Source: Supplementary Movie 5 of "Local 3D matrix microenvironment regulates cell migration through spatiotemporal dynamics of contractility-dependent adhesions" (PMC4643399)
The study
The authors set rat-tail collagen I gels (3 mg/ml) at different temperatures to obtain different fibre architectures, place human foreskin fibroblasts in them, and follow cell-matrix adhesions and migration by live imaging.

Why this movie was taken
It demonstrates the adhesion-tracking method in an FB4 gel ("fibrillar bundled", set at 4 °C; cells are added afterwards and left to invade). No drug treatment is mentioned. EYFP-paxillin marks adhesions; collagen is fluorescently labelled. Images are projections of processed z-stacks. Five panels, left to right: collagen (red) with EYFP-paxillin (green); EYFP-paxillin alone (white); paxillin with adhesion tracks ("Ad Tracks", magenta), the path of each adhesion over its lifetime; paxillin with adhesion vectors ("Ad Vectors", green arrows), the averaged instantaneous movement; paxillin with both. Tracks and arrows are software overlays. Frames are 30 s apart, 33.5 min in total; no clock or scale bar is visible in the frames supplied.

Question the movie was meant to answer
How do individual adhesions of a fibroblast in 3D collagen appear, move and last over time, and in which directions do they move?

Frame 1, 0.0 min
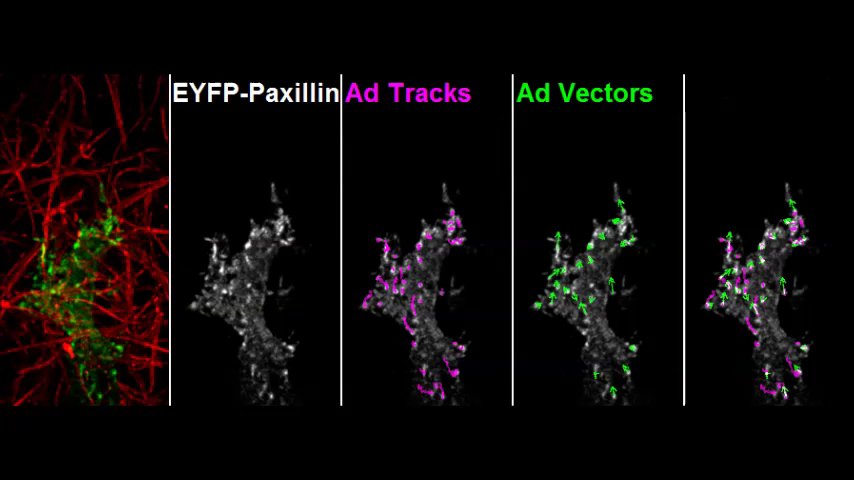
A human fibroblast is gripping a network of thick, bundled collagen fibres through many small integrin-based adhesions. At each one, integrins bind collagen outside the cell, while paxillin and other adaptor proteins connect them to actin inside. In fibroblasts generally, actin polymerization pushes protrusions forward, new adhesions anchor them, and actomyosin pulls on the adhesions, which mature, slide or disassemble. An adhesion can therefore move because it is remodelled, because it slips, or because the collagen beneath it is pulled along. The movie asks which adhesions persist and which way they travel.

At the start the cell is already spread and branched. Paxillin is concentrated in spots and short streaks, densest on two protrusions at one end of the cell, one ending in a thin process, while the cell body carries a dimmer, more diffuse pool, probably cytoplasmic paxillin. Several streaks overlap collagen fibres or run along them, as expected if fibres dictate where adhesions form, though a projection cannot prove contact in depth. Many vectors point toward the protruding end but others diverge, so adhesions do not all move together. Since tracks are drawn even here, they probably show whole-lifetime paths, and one frame cannot establish whether the cell is advancing.

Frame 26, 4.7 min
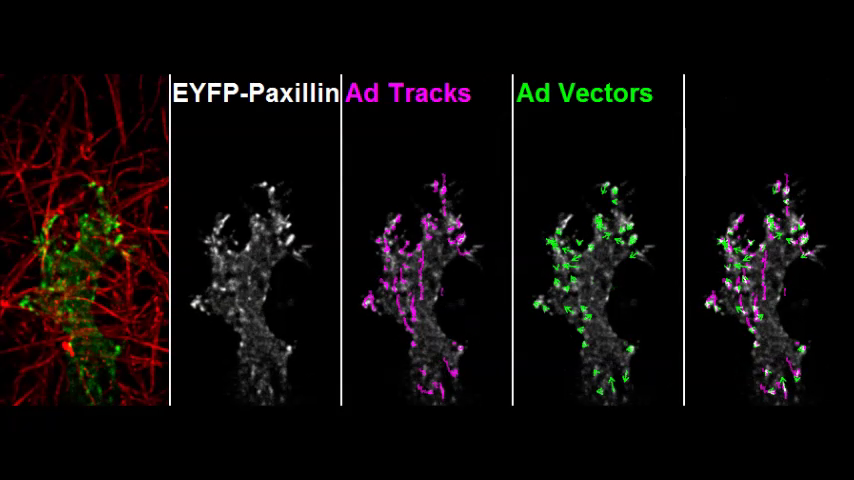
The fibroblast is building new grips at its protruding end and has begun to draw collagen toward itself. Paxillin accumulates at the tip of the thin process, which was dim at the start, and forms bright streaks on the neighbouring protrusion, which now reaches further forward. A lateral spike off the front also becomes clearer. Recruitment this fast suggests that integrin clusters on newly contacted collagen are being reinforced, probably by actomyosin tension, although a focus change could add some brightness.

From about 2 min, vectors in the thin process point back toward the cell, and later the spike's also points inward. The fibres move with the same sense: collagen ahead of the front shifts slightly toward the cell, while collagen around the body shifts forward, each by about a tenth of the neck width or less. Stage drift alone could not make them converge, so contractility is probably already loading the young adhesions and moving the matrix beneath them, with some slipping or remodelling possible as well. Elsewhere directions are mixed and change between frames. A few faint streaks beside the body disappear early, whereas the bright side adhesions persist. New tracks appear already long, supporting the whole-lifetime reading.

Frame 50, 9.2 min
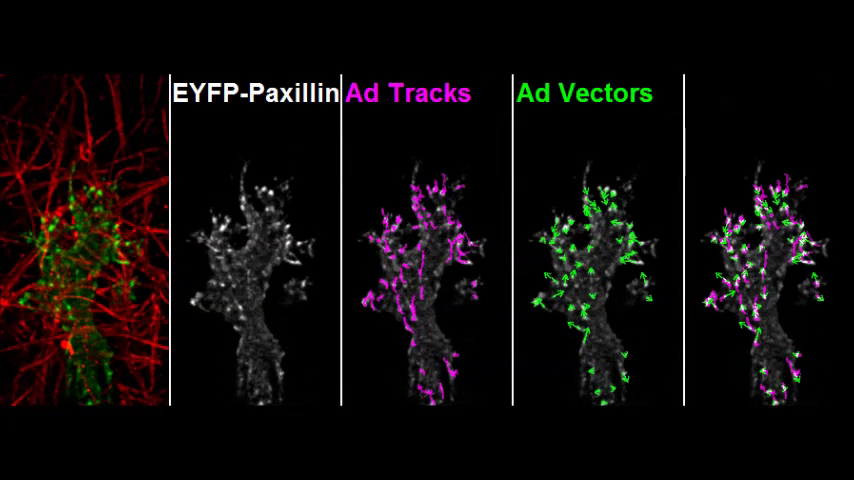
The fibroblast is widening its front and testing new directions while pulling collagen toward itself from ahead and from one flank. From about 6 min it sends a thin spike forward between the two earlier protrusions. By 9.2 min this spike extends beyond the older tip adhesions, and paxillin spots fill much of the gap behind it. Actin polymerization probably drives the spike, with new integrin contacts anchoring its base. Many vectors in this front now point back toward the body, and the collagen there also moves back, so the cell edge advances while its grips and their fibres travel rearward, consistent with actomyosin traction.

The lateral spikes lengthen into paxillin streaks on a flank collagen bundle, which swings toward the cell by about a fifth of the neck width after about 5 min. Lateral protrusions of fibroblasts on suspended fibres likewise pull neighbouring fibres inward within minutes (PMC7374753). A paxillin patch that looks detached brightens on the same bundle; it is probably the end of a side protrusion whose thin connection is lost in the projection, though another cell's process is possible. Farther back on this side, a bright adhesion fades and the edge beside it flattens, suggesting local disassembly and retraction. The opposite side adhesions persist.

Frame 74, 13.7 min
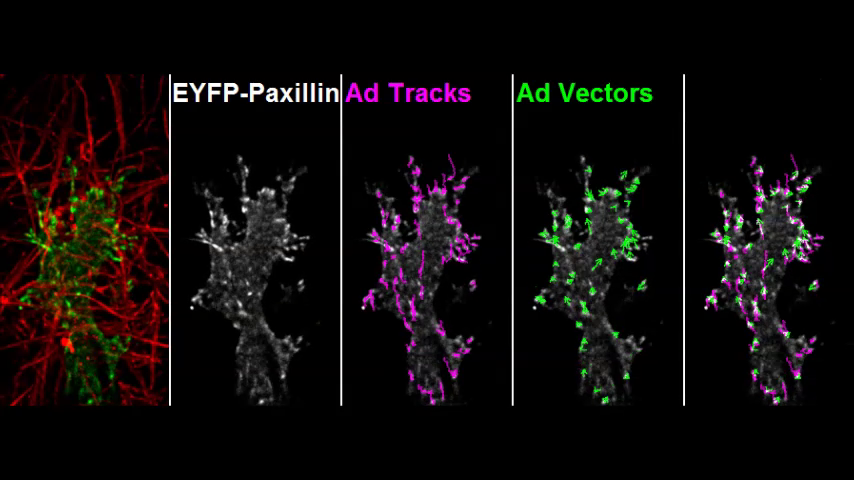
The fibroblast is consolidating its front and opening a new side protrusion farther back. The thin forward spike gains discrete paxillin spots along its length, suggesting that it has found collagen and is recruiting adhesion proteins at successive contacts. Beside it, diffuse paxillin fills a broad, blunt lobe up to the row of adhesions at its edge, probably as cytoplasm flows in behind grips already made. Finer processes extend on either side, and one lateral group lengthens into outward-pointing streaks.

From about 11.5 min, a branched protrusion grows beside the narrow neck, so protrusion is not confined to the front. The long vector there just before probably reflects mismatched adhesions rather than rapid sliding.

The matrix movement changes at the same time. After about 10 min the collagen under the front stops moving rearward and starts to move forward, and the adhesions' rearward motion also becomes less uniform: outer process vectors often point outward, while one side cluster points inward and forward. Body adhesions move forward at about the pace of the collagen around them, so most of their travel is probably matrix carried by the cell, not sliding. The detached patch dims, suggesting its adhesions are weakening or leaving the imaged depth.

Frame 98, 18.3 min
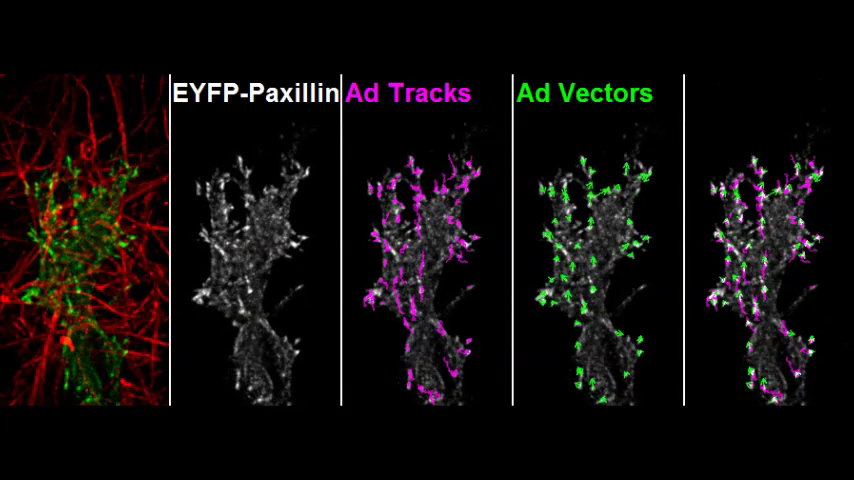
The fibroblast is turning its scattered front probes into broader, shared protrusions, and its outer process has caught a collagen fibre and is pulling it. Diffuse paxillin thickens the outer front process where it joins the blunt lobe, whose edge adhesions dim. On the other side, a thin paxillin arch comes to link two forward processes, and the cell may be spreading between their grips. Faint spots ahead of the outer process after about 17.5 min may be new contacts.

Adhesions turn over unevenly. The lobe's lateral cluster thins from many streaks to a few, some of its vectors pointing inward, while adhesions on the opposite flank persist. The outer process's tip reaches a curved fibre at about 14 min; its tip vectors turn inward at 15.0–16.0 min as that fibre bends back toward the cell, then outward again, so protrusion and traction probably alternate there. Body adhesions still drift forward, keeping pace with the surrounding collagen.

The detached patch gives way to a thin paxillin line running from its position toward the neck, which supports a side protrusion, although a gap remains. Behind the neck, the side branch extends rearward.

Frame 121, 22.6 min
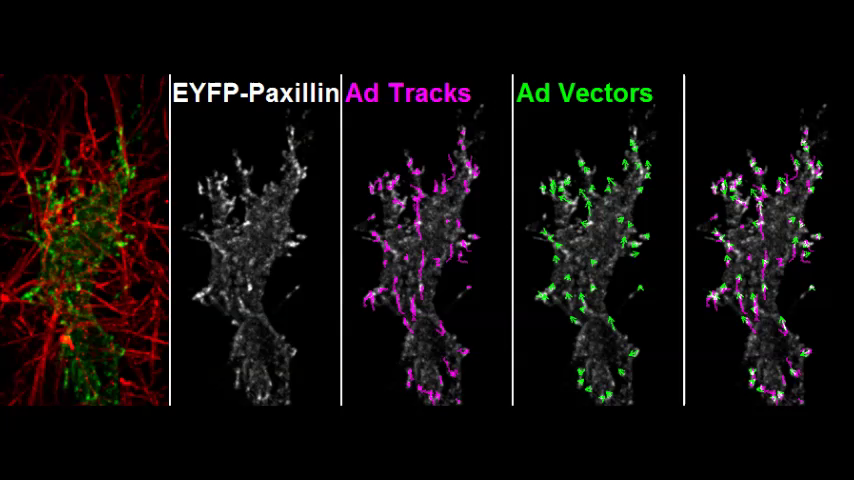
The fibroblast is now committing to its outer front process, which goes from probing to anchored growth. The faint spots seen ahead of it were probably early contacts: from about 20 min a thin paxillin line runs through that region, then brightens and gains discrete adhesions by 22.6 min. Diffuse paxillin fills in behind, broadening the process's base. It runs along a thick collagen fibre, so contact guidance is plausible; in other cells individual protrusions follow local fibres, even with myosin inhibited (PMC5662575). The tip streak's vectors point inward at 18.5–20 min, then most in the process point forward. The collagen around its base also moves forward, so these adhesions may be carried with the matrix as well as adding material at their leading ends.

The neighbouring arch disappears, leaving the gap open, so the suggested spreading between those two grips did not follow. Several streaks within the body fade and the bright flank cluster begins to shrink, whereas the lateral cluster on the opposite side persists; grips are being lost selectively. The side line shrinks mostly to its tip, and diffuse paxillin narrows the gap between the rear branch and the body.

The single long vector at 21.8 min is probably another mismatch.

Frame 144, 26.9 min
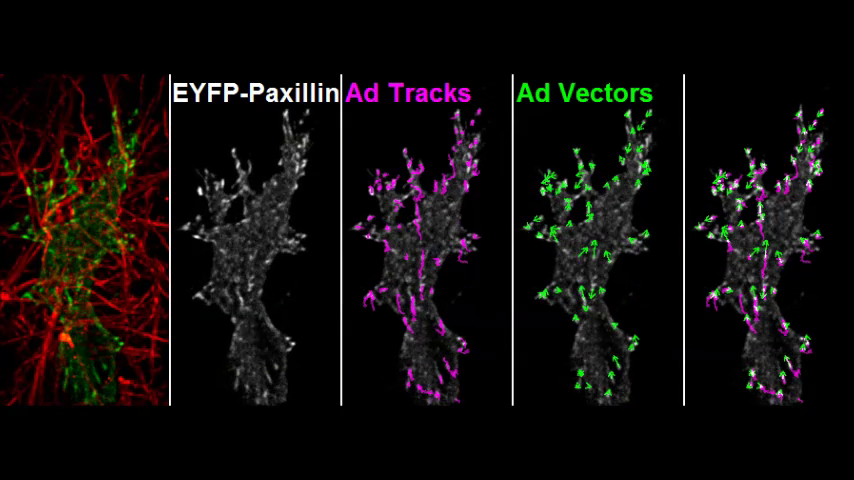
The fibroblast is now pulling on its newly anchored outer process while withdrawing support elsewhere. Paxillin-rich adhesions and diffuse paxillin fill the process farther out, and the faint spots beside its tip become a second prong. By 26.9 min several tip vectors point back toward the body, reversing the mostly forward motion at 22.6 min. Collagen ahead of this process now also shifts back toward the cell, while collagen beneath the rest of the front keeps moving forward, so fibres converge on the process. This repeats the earlier sequence of extension then traction, probably as actomyosin loads young grips; some slipping or remodelling at the tip remains possible.

From about 24 min, a thin paxillin bridge again links the side lobe to the middle process, but the space behind it stays open. The middle process lengthens and branches, while a lateral spike brightens at its tip. The isolated side line fades away, suggesting failed adhesion or movement out of the imaged depth.

Toward the rear, diffuse paxillin spans the gap between side branch and body, and the branch's corner adhesion persists, probably anchoring this spread edge. The bright flank cluster opposite now fades, as do several rear streaks.

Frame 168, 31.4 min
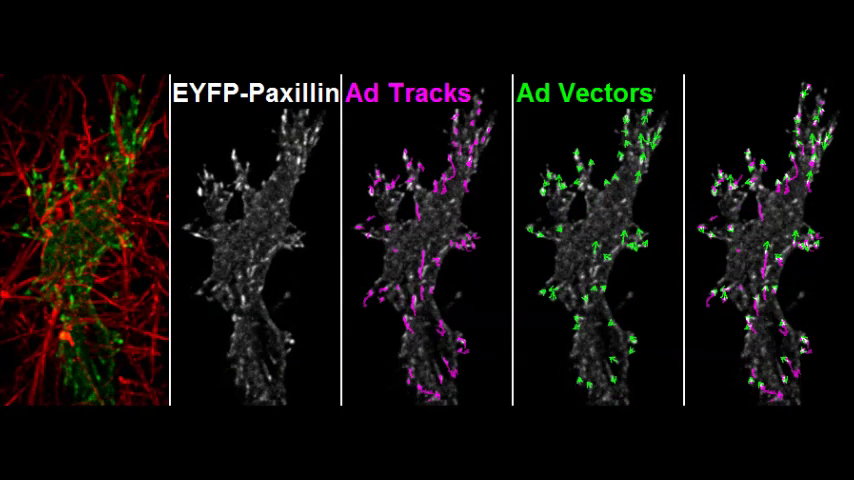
The fibroblast is turning its outer process into a broad, multi-pronged leading protrusion, while the neighbouring middle process stalls. Diffuse paxillin widens the outer process and rows of discrete adhesions run along its prongs, which reach further forward. Rearward tip vectors persist to about 28.4 min, become mixed, then turn mostly forward by 30.7–31.4 min. Collagen beneath the process's base moves forward at a similar pace, so matrix carried by the cell explains part of this swing, with actin-driven growth at the prongs probably adding to it. Collagen farther ahead is still drawn back toward the cell, and a bright collagen clump has built up at the base of the process, consistent with fibres being gathered there.

The bridge to the side lobe stays, but the gap behind it remains open. The long vector there at 28.4–29.2 min is probably a mismatch.

The lateral cluster on the outer-process side breaks into several small streaks by about 29 min, and paxillin brightens along the concave edge running back from it. Contractile cells commonly bow inward between anchors, so tension between the cluster and rear is plausible. A central body adhesion keeps moving forward with the collagen around it, while the diffuse paxillin between rear branch and body thins, suggesting that this spread region is not stable.

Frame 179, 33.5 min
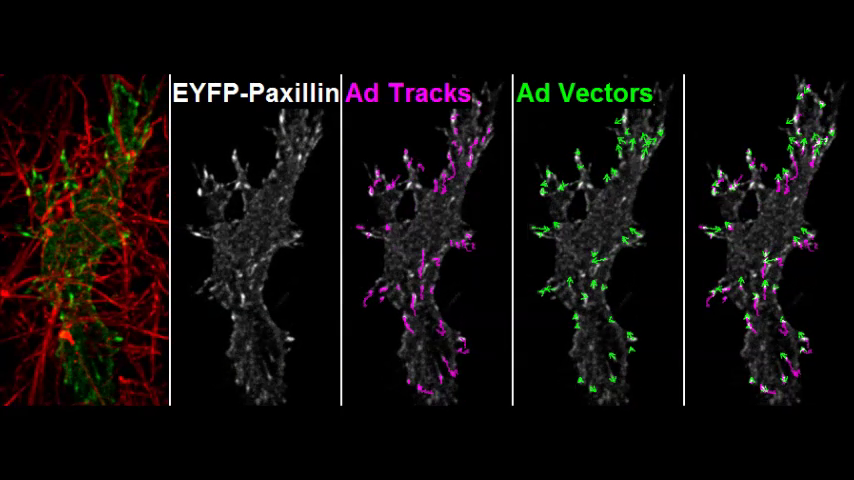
The fibroblast ends the movie still extending its broad outer process, while adhesion movement there loses its shared direction. The prongs reach the edge of the field. The mostly forward vectors at 31.4 min turn mixed, with some pointing sideways or back by 33.5 min, so this is a partial shift toward traction or remodelling rather than a clear pull. A thin spike also lengthens from the process's inner flank, so side probing continues.

The lateral cluster on that side drops to a few streaks, showing that many of these grips were short-lived. On the opposite flank, the lateral spike's vector turns inward, probably under contractile load. The central body adhesion loses its long forward vector, with a sideways vector beside it that is probably a mismatch, but neighbouring body adhesions continue forward with the collagen. The bridge still spans an open gap, and the rear spread region stays thin.

Over the whole movie, front adhesions turn over and reverse direction, while collagen beside and beneath the body, the body adhesions and the neck all move forward by about a third to just over half of the neck's width. Much of the collagen ahead of the front shows little or opposite movement, so the cell has drawn the matrix together around its front.

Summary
The fibroblast holds bundled collagen through paxillin-containing adhesions, which in fibroblasts generally link integrins to contractile actin. Here it repeatedly extends processes, grips and pulls, and it visibly draws the collagen together. At 0 min it is already branched. By 4.7 min new adhesions form at its front, and by 9.2 min many of these move rearward, as does the collagen there, while a forward spike advances and a flank bundle swings inward. After about 10 min the collagen under the front turns forward. From 11.5 to 18.3 min, diffuse paxillin fills the front behind existing grips, a side branch grows near the neck, and the outer process bends a fibre back. After about 20 min the fibroblast favours this outer process: faint contacts become discrete adhesions, cytoplasm probably flows in behind them, and it broadens by 31.4 min. Its adhesions move mostly forward at 22.6 min, partly back at 26.9 min as collagen ahead is also drawn back, forward at 31.4 min and in mixed directions at 33.5 min. The front extends far more than the neck, which moves forward with its collagen by nearly half its own width. The rear end lies outside the field, so whole-cell migration cannot be judged.

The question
Adhesions appear mainly at process tips and along growing processes (4.7, 9.2, 22.6–31.4 min), often before diffuse paxillin fills in behind them. They last unequally: bright spots that came and went within the movie and could be followed for at least 3 min mostly lasted about 5–13 min, while some flank and body adhesions persisted for more than 18 min. Direction depends on place and time. Front adhesions move rearward at 9.2 min, and the outer process reverses repeatedly. Body adhesions move forward throughout, at nearly the same pace as the collagen around them, so their travel is mostly matrix movement. Adhesions behind the neck do not follow the collagen, so sliding or remodelling dominates there, and both probably contribute at the outer tip. One cell, no visible scale, projected depth and occasional mismatched vectors limit firm rates.

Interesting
First, the matrix converges on the front: collagen around the body moves forward by up to about half the neck width, while much of the collagen ahead moves little or toward the cell. Drift cannot make both. Confidence is high for the convergence, moderate that actomyosin drives it, because myosin is not reported; the companion actin movie in FB4 shows a similar pattern. Fibre tracking before and after blebbistatin would test the cause.

Second, outer-process adhesions alternate between outward and inward motion within minutes (15.0–20, 22.6–31.4 min), and two inward phases coincide with collagen being pulled back (from about 15 and 24 min). This could reflect coupled cycles of protrusion and contraction. Confidence in the reversals is moderate, but low that they are rhythmic. Longer, faster imaging of paxillin, F-actin and myosin could test this, with Rho-kinase inhibition.

Third, paxillin bridges join neighbouring processes but leave open gaps: one forms by 18.3 min and disappears by 22.6 min, while another lasts from about 24 to 33.5 min. The processes may encircle collagen, or merely overlap in projection. Confidence in true joining is moderate to low. Membrane-labelled, high-resolution 3D imaging would show whether the loops are continuous and contain fibres.

